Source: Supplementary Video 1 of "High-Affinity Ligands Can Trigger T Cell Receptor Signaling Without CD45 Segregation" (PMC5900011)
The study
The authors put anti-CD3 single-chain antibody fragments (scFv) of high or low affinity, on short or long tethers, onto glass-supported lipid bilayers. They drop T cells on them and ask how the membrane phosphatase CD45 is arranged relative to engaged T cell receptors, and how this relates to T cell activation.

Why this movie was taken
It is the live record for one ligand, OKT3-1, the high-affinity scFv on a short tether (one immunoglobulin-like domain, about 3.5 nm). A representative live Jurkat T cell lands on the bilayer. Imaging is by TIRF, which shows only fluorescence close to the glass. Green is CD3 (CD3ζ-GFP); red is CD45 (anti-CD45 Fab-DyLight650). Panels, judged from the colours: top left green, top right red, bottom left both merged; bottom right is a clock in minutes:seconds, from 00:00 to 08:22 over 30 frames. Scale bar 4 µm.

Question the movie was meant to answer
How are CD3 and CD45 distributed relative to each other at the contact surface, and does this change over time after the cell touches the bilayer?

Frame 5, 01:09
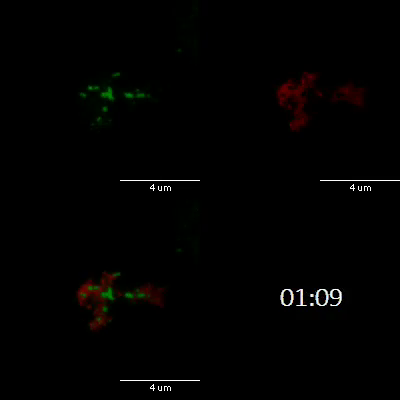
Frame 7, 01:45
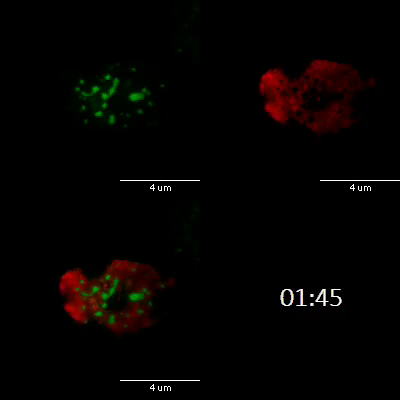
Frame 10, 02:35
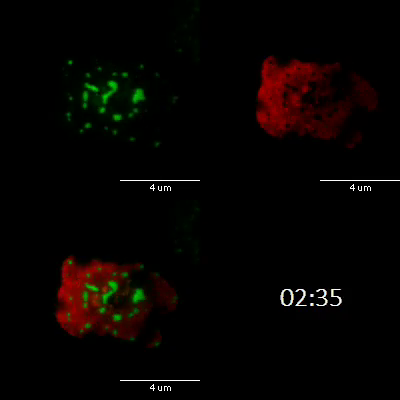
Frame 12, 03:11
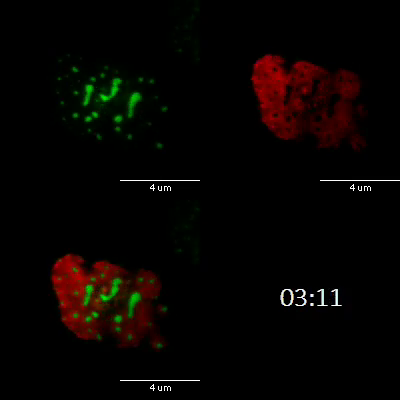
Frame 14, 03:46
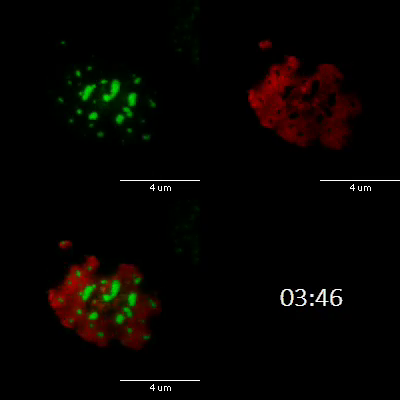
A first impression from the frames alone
The central CD45 island may descend from a double-positive spot close to the first foothold, present minutes before the ring. Seen: from about frame 8 a small spot positive for CD45 and dim CD3ζ-GFP haze sits beside the hub cluster. It stays almost in place through about frame 21 while the cluster bends around it into a hook. Other clusters then join, and the spot seems to become part of the island enclosed by the ring. By eye it lies within a few tenths of a micrometre of the frame 2 foothold, although a CD3 cluster occupies the hub in frames 3-6. In frames 19-20 the spot looks at least as bright in CD45 as nearby membrane. Inference: the ring may form around a pre-existing site that resists sorting, rather than enclosing ordinary membrane by chance. Candidates are a membrane fold, an endosome or recycling site holding both proteins, an actin-rich structure, or CD45 confined by the curved cluster.

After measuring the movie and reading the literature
Long-lived CD45 spot marks the future ring centre
In the one cell filmed on this ligand, a bright spot of the phosphatase CD45 appears near the middle of the contact about two minutes after landing, outlasts every other such spot tracked, and ends up as one part of the CD45-filled centre of a broken ring of receptors.

What speaks against the claim comes first. The tie to the first foothold fails: CD45 at the later spot is unremarkable in frames 2-6, and 13-19% of deep central points lie equally close to the foothold. Double positivity is weak: CD3 is raised over matched pixels in 7 of 7 frames from 8 to 14, but as haze without a peak, and at frames 16-17 it is below matched pixels. In video 2 the comparable spot has no raised CD3. Origin and mechanism cannot be tested here at all: there is no membrane dye, endosome or actin marker, quenching or bleaching, and only one cell on this ligand.

What remains is seen clearly. In 1 of 1 OKT3-1 cells, a CD45 maximum can be linked in 24 of 24 frames from 01:45 to 08:22, the longest of 514 tracks, most of which last one frame. It is 1.6-2.5 times as bright as nearby membrane in frames 8-23 and 1.2-1.4 times later. It appears after landing and moves 0.71 µm as the hook closes, so fixed dirt is unlikely. It is not the brightest maximum in every frame, and a stricter tracker splits it.

The island is not the spot alone. The central bright patch jumps from about 0.12 to about 0.4-0.55 µm2 at frame 21, when neighbours join; at least two long-lived maxima lie in it. The ring stays open in frames 24, 27 and 30.

Biologically, receptor clusters move inward and gather around a patch they have not bound. The spot was bright before that, which favours a structure already there, such as folded or loosely attached membrane, over simple crowding. Crowding is not excluded: late in the movie the most enclosed membrane is the brightest, although enclosure does not predict CD45 overall. Video 2's longest-lived maximum is also central, but it arises late, on another ligand, and forms no such island.

The nearest paper opened shows, in a fixed synapse, TCR raised about 100 nm in the patch inside a receptor ring (PMC8587899). New here is only the live history of a CD45 spot in one cell. The source paper prints what appears to be the same cell in Figure 4A, and Figure 4D shows a CD45-containing gap; the passages read discuss rapid segregation only. Figure 6 and some other figures were not opened.

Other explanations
1. Ordinary membrane enclosed by chance, with CD45 crowded by surrounding clusters (about 35%). For: at frames 22-30 median CD45 is highest in the most enclosed pixels (73-100, spot pixels included), and the patch grows by joining neighbours. Against: correlation of enclosure with CD45 over the contact is -0.41 to -0.01, and the spot is bright from frame 8, before the ring.
2. Endosome or recycling site, a subset of the leading class (about 20%). For: a vesicular pool of CD3ζ reaches the synapse in killer T cells (PMC4448150). Against: that arrives at about 6 min, the spot at about 2 min; no discrete CD3 peak.
3. Fab aggregate, debris or shed vesicle (about 10-15%). For: the video 2 spot is nearly fixed and red only. Against, video 1: absent before frame 7, moves 0.71 µm. Shed synaptic vesicles are not enriched in CD45 (PMC6748831).
4. Ring built on the first foothold: not supported.
5. Unrelated transient peaks linked together: unlikely, 24 of 24 frames against 305 of 514 tracks lasting one frame, though the link between frames 23 and 30 runs through a growing patch and is less secure.

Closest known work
PMC8587899 (opened, passages), the nearest: fixed T cell with a ring of TCR clusters; the enclosed patch holds TCR raised about 100 nm. Same: ring around a TCR-containing patch. Differs: fixed, no CD45 in that example, no history. Left as new: the live lineage of a CD45 spot for 6.6 min before and during ring formation, in one cell.
PMC4448150 (opened, passages): TCR gathering at about 2 min, vesicular CD3ζ at about 6 min in killer T cells; no CD45 spot in the passages.
PMC6616304 (opened, passages): review; CD45 in the distal ring, subsynaptic vesicles.
PMC6255827 (opened, passages): pericentriolar CD3ζ vesicles deliver PRL-1, not CD45.
PMC6748831 (opened, passages): synaptic ectosomes, CD45 not detected or enriched.
PMC4923147 (opened, one passage): CD45 peripheral to the centre.
PMC12996124 (opened, passages): synapse map; no CD45 passage found.
PMC5821895, PMC8222282, PMC10036606 (not opened, abstracts): early TCR-CD45 separation at microvilli. From memory, older work reports CD45 returning to the synapse centre; not found in open text, a lead only.

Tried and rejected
Foothold lineage: rejected. Enclosure as a general cause of bright CD45: correlation -0.41 to -0.01, but the most enclosed pixels are brighter at frames 22-30, so not excluded. Contact-wide topography or focus coupling: high-pass correlation of CD3 and CD45 away from clusters -0.15 to 0.25, weak. Gaussian size: 0.19-0.59 µm with negative backgrounds in several frames, not used. First tracker split the track at frames 19-20 because its interior mask drops points near dark clusters; this is my reading of why, and the contact-filled mask gave 24 points. Correction to my first draft: nearby contrast is 1.2-2.5 times, not 2-3, and the third island maximum is probable, not shown. Limits: 8-bit compressed video, green clipped in large clusters, about 17 s interval, one cell per ligand.

